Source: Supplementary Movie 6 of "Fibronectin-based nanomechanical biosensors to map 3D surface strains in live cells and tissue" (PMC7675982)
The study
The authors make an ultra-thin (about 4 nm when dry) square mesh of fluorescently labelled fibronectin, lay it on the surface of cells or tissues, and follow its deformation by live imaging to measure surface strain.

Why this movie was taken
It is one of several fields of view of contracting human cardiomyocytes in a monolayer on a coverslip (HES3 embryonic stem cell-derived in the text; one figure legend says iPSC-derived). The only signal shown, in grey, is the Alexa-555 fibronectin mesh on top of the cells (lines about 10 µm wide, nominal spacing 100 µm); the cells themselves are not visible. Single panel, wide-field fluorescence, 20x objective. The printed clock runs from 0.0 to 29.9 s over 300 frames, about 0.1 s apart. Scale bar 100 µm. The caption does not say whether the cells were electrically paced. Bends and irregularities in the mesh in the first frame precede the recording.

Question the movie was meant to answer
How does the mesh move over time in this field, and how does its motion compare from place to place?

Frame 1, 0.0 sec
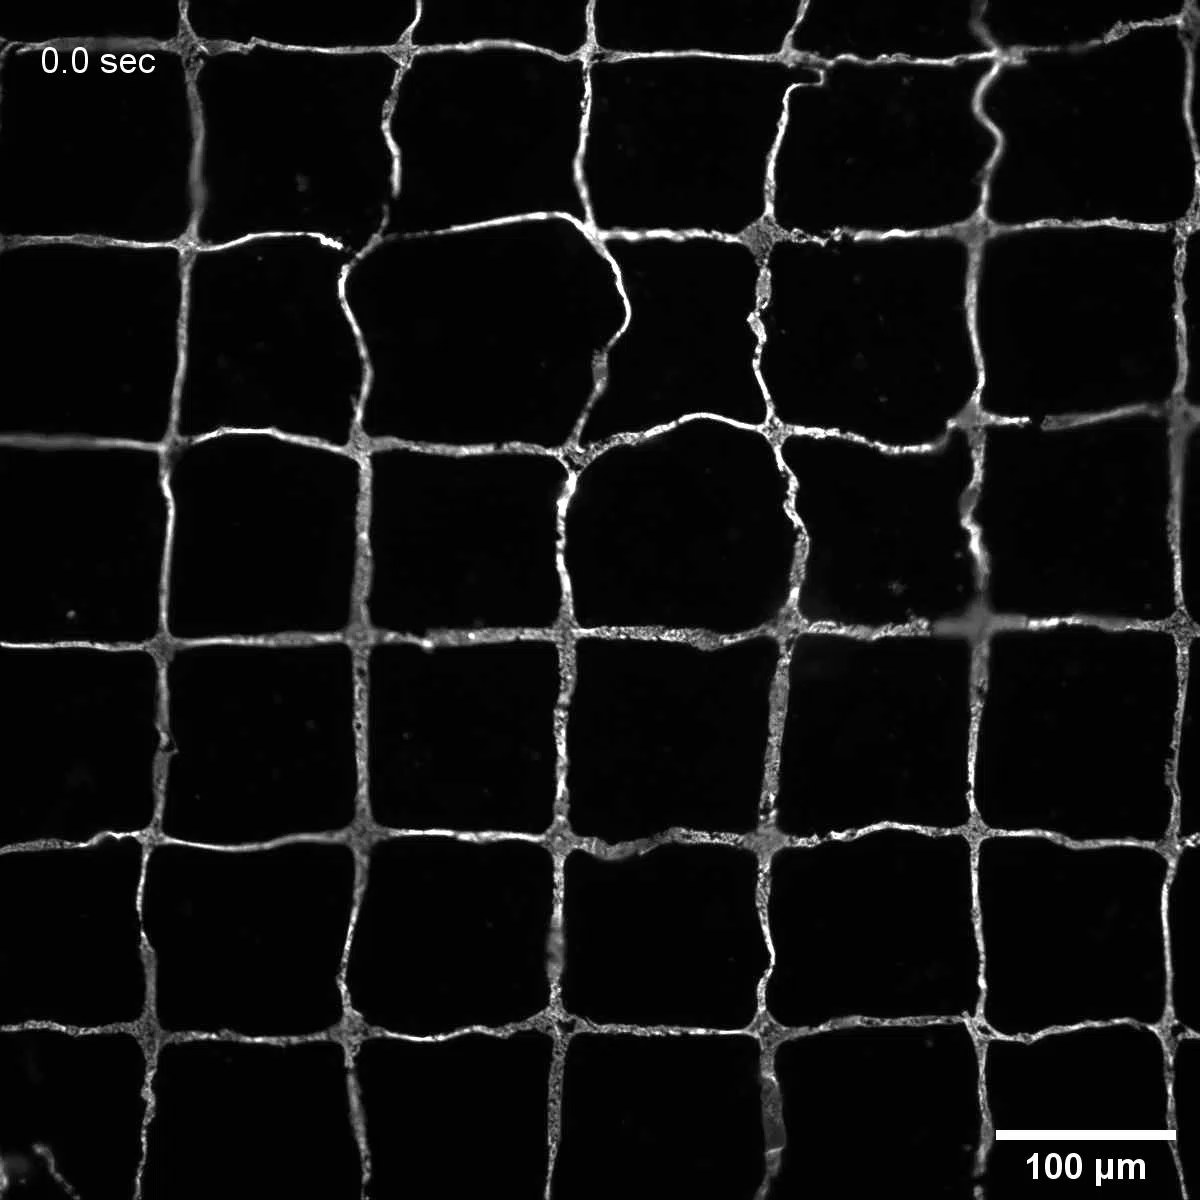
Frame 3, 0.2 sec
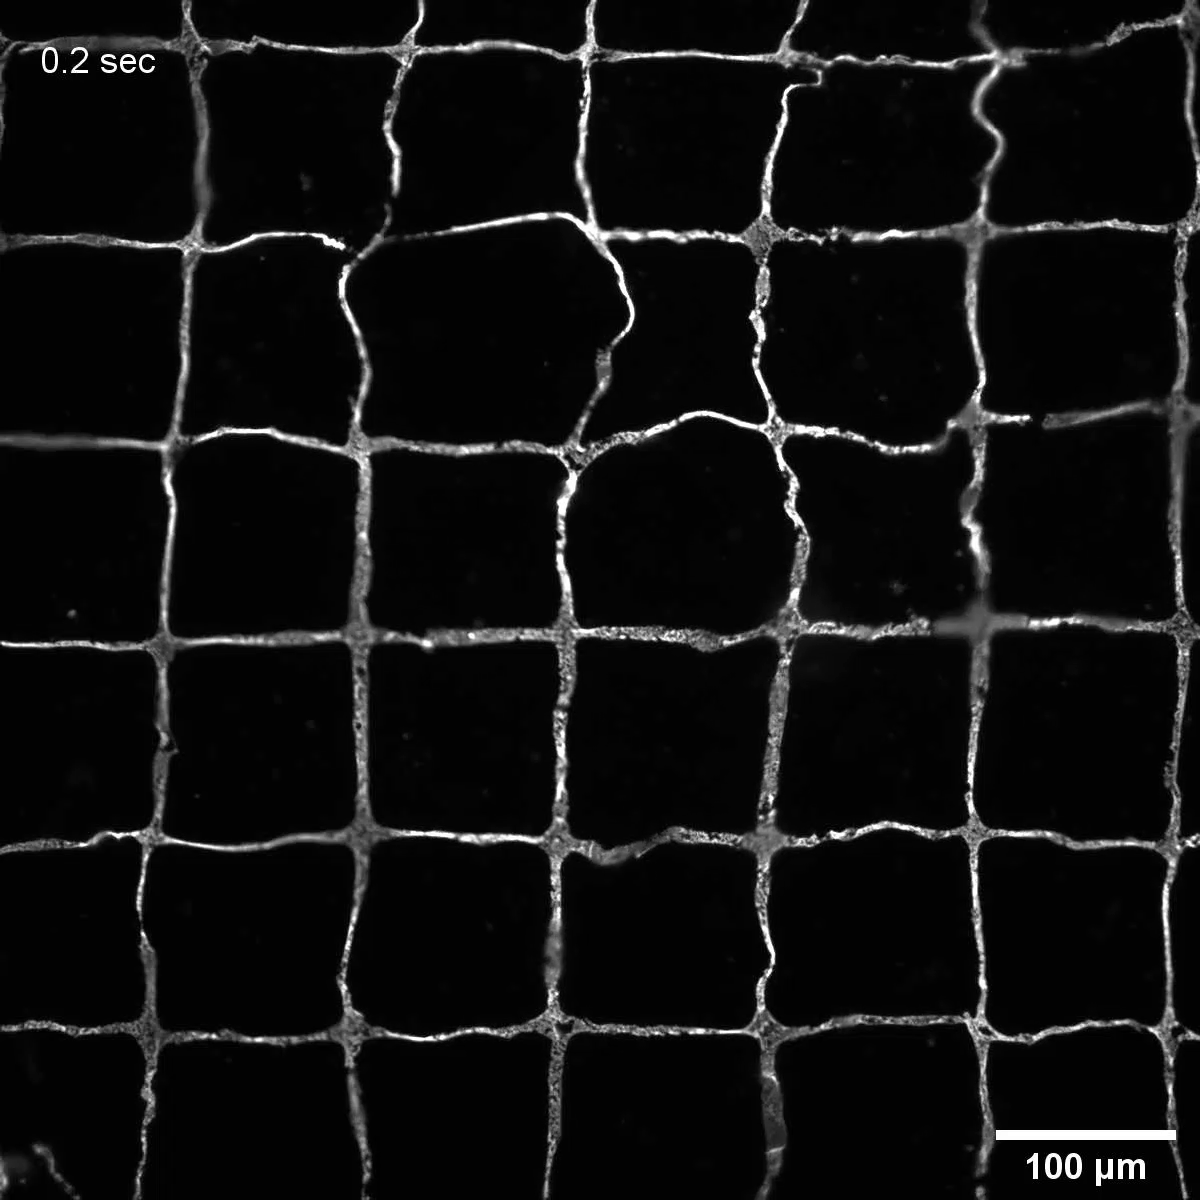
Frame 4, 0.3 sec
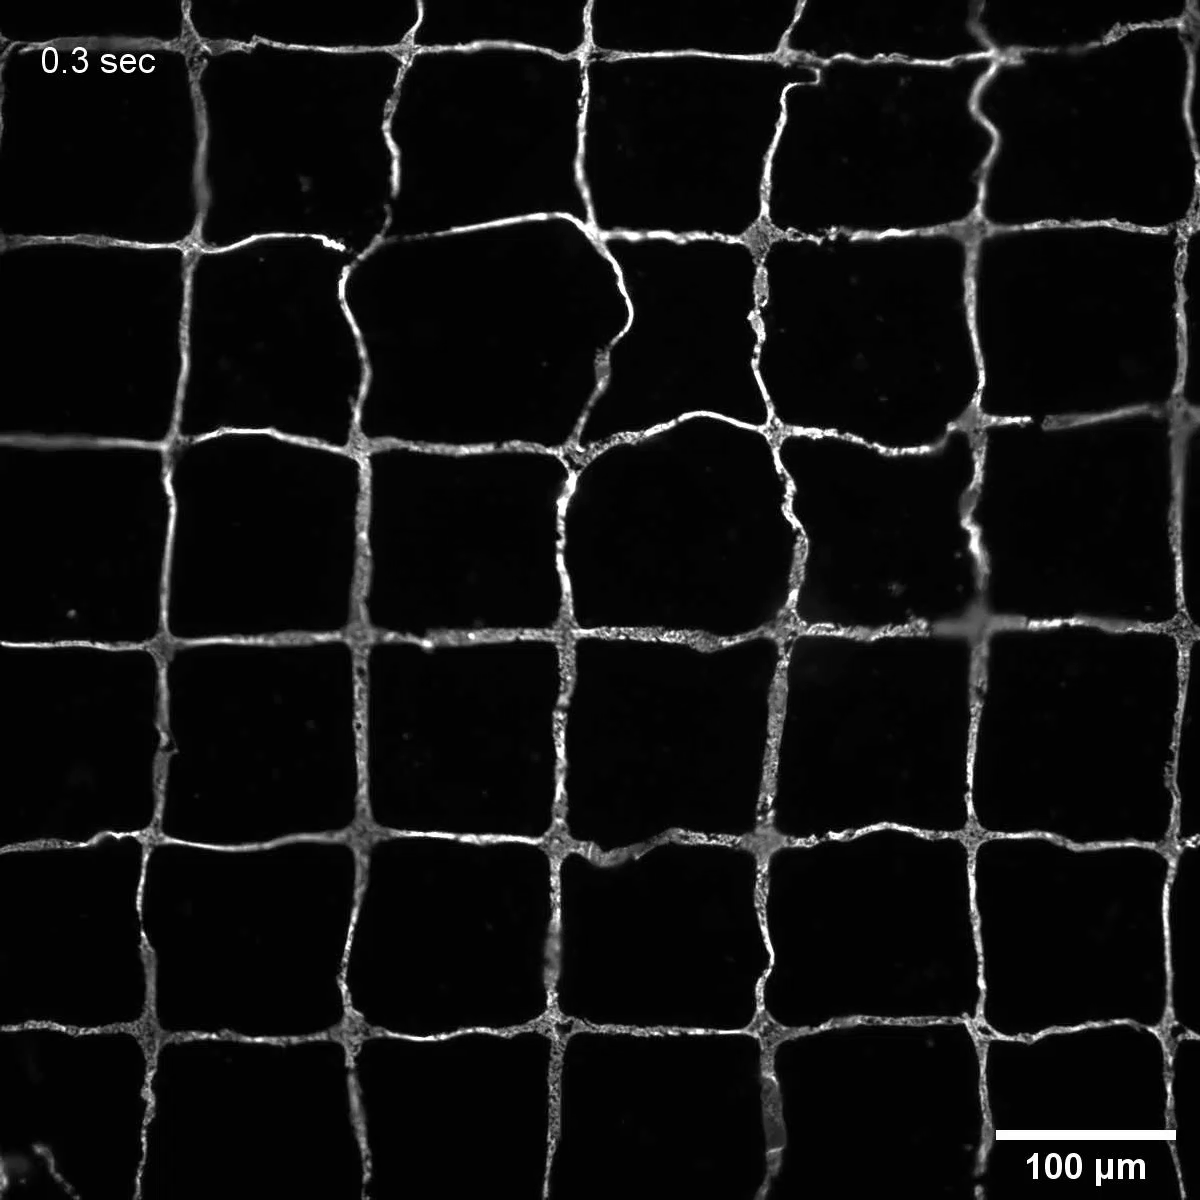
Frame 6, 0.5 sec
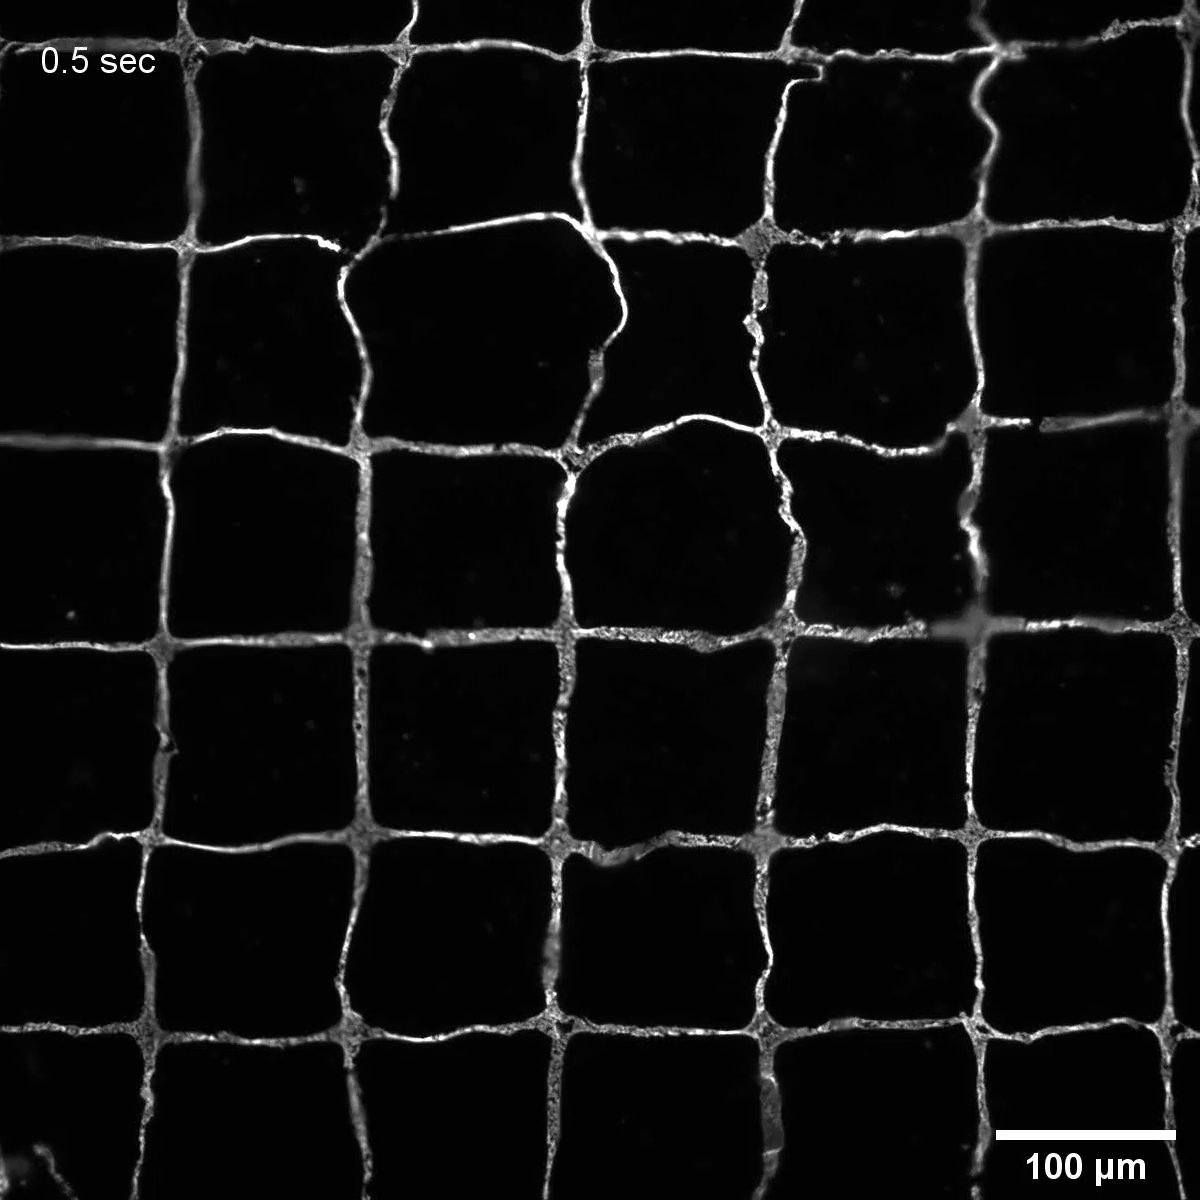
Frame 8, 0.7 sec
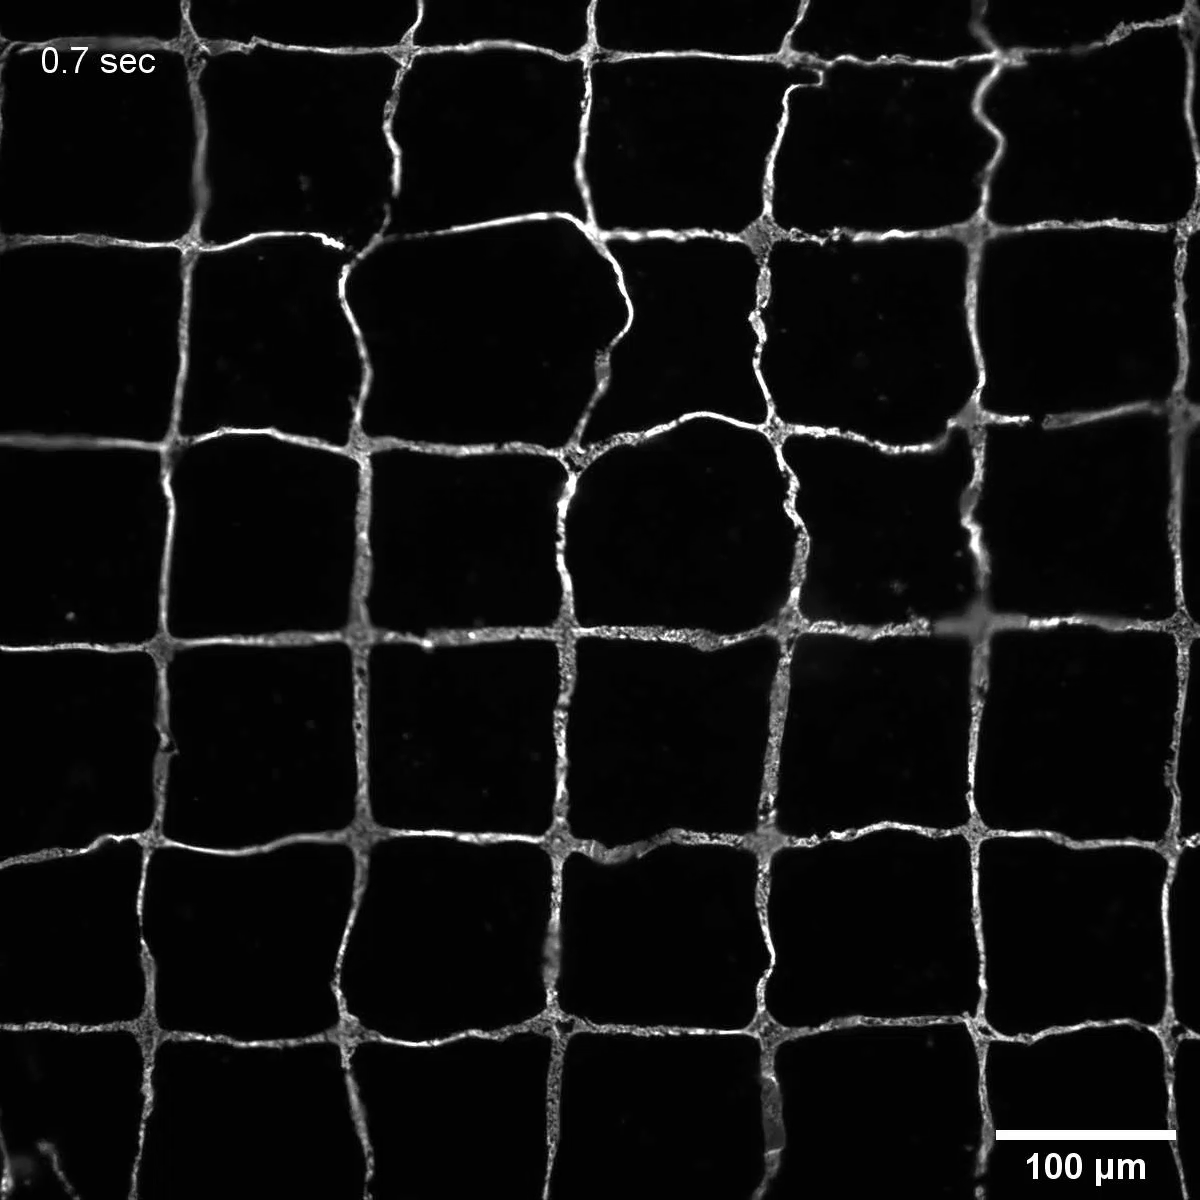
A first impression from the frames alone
Early upper beat intervals come in runs of short and long, not at random, and the run pattern appears to repeat once before a steady rhythm sets in. Seen in frames: by eye in the kymograph, the first 14 intervals fall into two classes, about 0.6 to 0.65 s (S) and about 0.8 s (L), in the order S S L L L S S, then S S L L L S S, each group lasting about 5 s. After one more long interval the rhythm settles near 0.73 s, between the two classes, until the end. The contracted phase keeps its width and mainly the rest phase changes. The notes call this uneven or irregular and miss the order. Inference: two rate states that alternate and then converge suggest a slow feedback on the pacemaker (for example calcium load or coupling to a second oscillator), a changing route from a remote source, or a transient after imaging began. Only two repeats, at 0.1 s sampling, so the period-seven pattern could be chance.

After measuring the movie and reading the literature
Heart-cell sheet beats in sawtooth timing groups
In one film of a human heart-cell sheet, beats come in five groups that quicken and then abruptly slow again before the rhythm steadies near 19 seconds, and in the three cases where a neighbouring patch that follows every second beat had the least time to recover, it responded late or only in part.

A sheet of human heart cells usually beats as one, because each contraction wave passes from cell to cell. In this one field it partly fails. What times the upper sheet lies out of view, and no voltage or calcium signal was recorded, so the cause of what follows is untested.

The reader's early order is real. Fourteen intervals run short-short-long-long-medium-short-short twice, and the halves match at r=0.995. Five of five sub-areas agree. The contracted phase stays near 0.37 s while the rest phase varies, so uneven frames do not explain it.

The description needs correcting. Intervals form a graded sawtooth, not two classes: groups open near 0.8 s, shorten to about 0.63 s, then jump back in one beat (asymmetry p=0.0002). Resets are 7, 5, 5 and 6 beats apart, and shift-7 correlation over 25 intervals is only 0.17. The rhythm steadies at 0.73 s near 19 s, not 11.7 s.

The lower-left patch is more informative. Late in the film it moves at half the upper rate. Across 40 upper beats it responds fully to 19, partly to 2, not to 19. With under 1.4 s since its last response it is late in 3 of 3 cases; with more, in 0 of 15. In one such case only its right third moves; in another the left lags far behind the right. This suggests slow or failed spread across the patch. But it rests on three beats, delay is not graded with recovery over all 18 cases (p=0.27), one beat was answered after only 0.8 s, and the first filmed beat shows the reverse order.

The sawtooth resembles Wenckebach grouping or phase slips under a hidden second oscillator. Group durations are near multiples of 0.62 s (p=0.0016, a test built afterwards). Against this, the fourth group and the steady rhythm do not fit a fixed driver, and lag across the visible sheet does not follow the interval (p=0.58). Slow feedback on a single pacemaker remains possible. Feedback from the patch has no support; an illumination transient is unlikely, since Movie 7 is regular first.

The sawtooth appears in 0 of 2 other fields; a half-rate patch in 1 of 2. The paper maps the two territories as 1.30 and 0.60 Hz; the text and figures I opened, including Supplementary Figs. 6 and 7, give no beat order or partial responses. The nearest opened study shows 2:1 block in human stem-cell sheets under fast pacing. What is left as new is one example without stated pacing, with grouped beats, seen by motion alone.

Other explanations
Slow feedback on one pacemaker, e.g. calcium load (about 25%). For: close to a one-step map, with 6.14, 6.29, 6.29, 6.33 and 6.53 followed by 7.7-8.1 (5 of 5 resets). Against: the lengthening is a single-beat jump. Missing test: calcium or voltage.
Feedback from the slow patch onto the upper sheet (about 10%). For: a late or partial response coincides with 2 of 5 resets. Against: 3 of 5 resets have none; intervals after answered and unanswered beats do not differ (7.39 vs 7.16, n=7 and 7, p=0.38; late 7.29 vs 7.31). Small n.
Transient after illumination (about 5%). Against: resets to frame 180; Movie 7 is regular first and irregular later. Time since light onset is unknown for either movie.
Changing route inside the field (about 3%): 0 of 41 beats reverse direction. A change outside the field is not excluded and belongs to the leading class.
Chance or artefact (about 7%): the sawtooth asymmetry and agreement of five areas argue against; the exact seven-beat repeat happened once and may be chance.
Mechanical pull posing as a patch response: 19 unanswered beats show amplitude of 0.15 or less, so pull is small; partial contraction and passive motion cannot otherwise be separated.
Pacing: not stated; drifting intervals make regular 1 or 2 Hz stimulation unlikely (inference).

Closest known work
Nearest opened: PMC6610482 (passages): 2:1 block and intermittent regional block with conduction delay in human iPSC atrial-like sheets. Same kind of block with delay; there under 5-7 Hz pacing through a patterned isthmus with voltage mapping. Left as new: it arises in a sheet with no stated pacing, seen by surface motion, together with sawtooth beat groups.
PMC7675982 (source, opened): same field, two dominant frequencies, no timing.
PMC12900431 (opened, passages): N:M entrainment of human iPSC-CM spheroids under periodic stimulation and modulated parasystole in patients; same class of explanation, driver known there.
PMC8920264 (opened, passages): pacemaker relocation in 2D stem-cell cardiomyocyte cultures; a possible cause, but no direction change is seen here.
PMC4452796 (opened, passages): interval variability, multifocal activity and reentry in neonatal rat monolayers; reports SD, not groups. Cites Bub et al. 1998, bursting calcium rotors (not opened).
PMC6773847, PMC6403385, PMC8178324, PMC4722014 (search openings only): beat-interval variability; clinical Wenckebach group beating.

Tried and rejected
Two interval classes: intermediate values recur. Period seven: resets 7, 5, 5, 6 beats apart; shift-7 r=0.17 over 25 intervals. Steady from frame 117: resets at 136 and 180. Looped frames or uneven time base. Direction reversal: 0 of 41. Conduction delay inside the visible upper sheet as cause of the groups: lag does not follow interval, p=0.58. Graded dependence of patch delay on recovery: not significant over 18 cases; only the below/above 14-frame contrast holds. Slow patch setting upper intervals: no support. Simple Wenckebach with fixed driver: fails on group 4 and the late rhythm. Movie 7 fast-patch trace has only 6 blocks and may include pulled motion, so its late irregular intervals are weak. A check failed for memory, redone in a check.

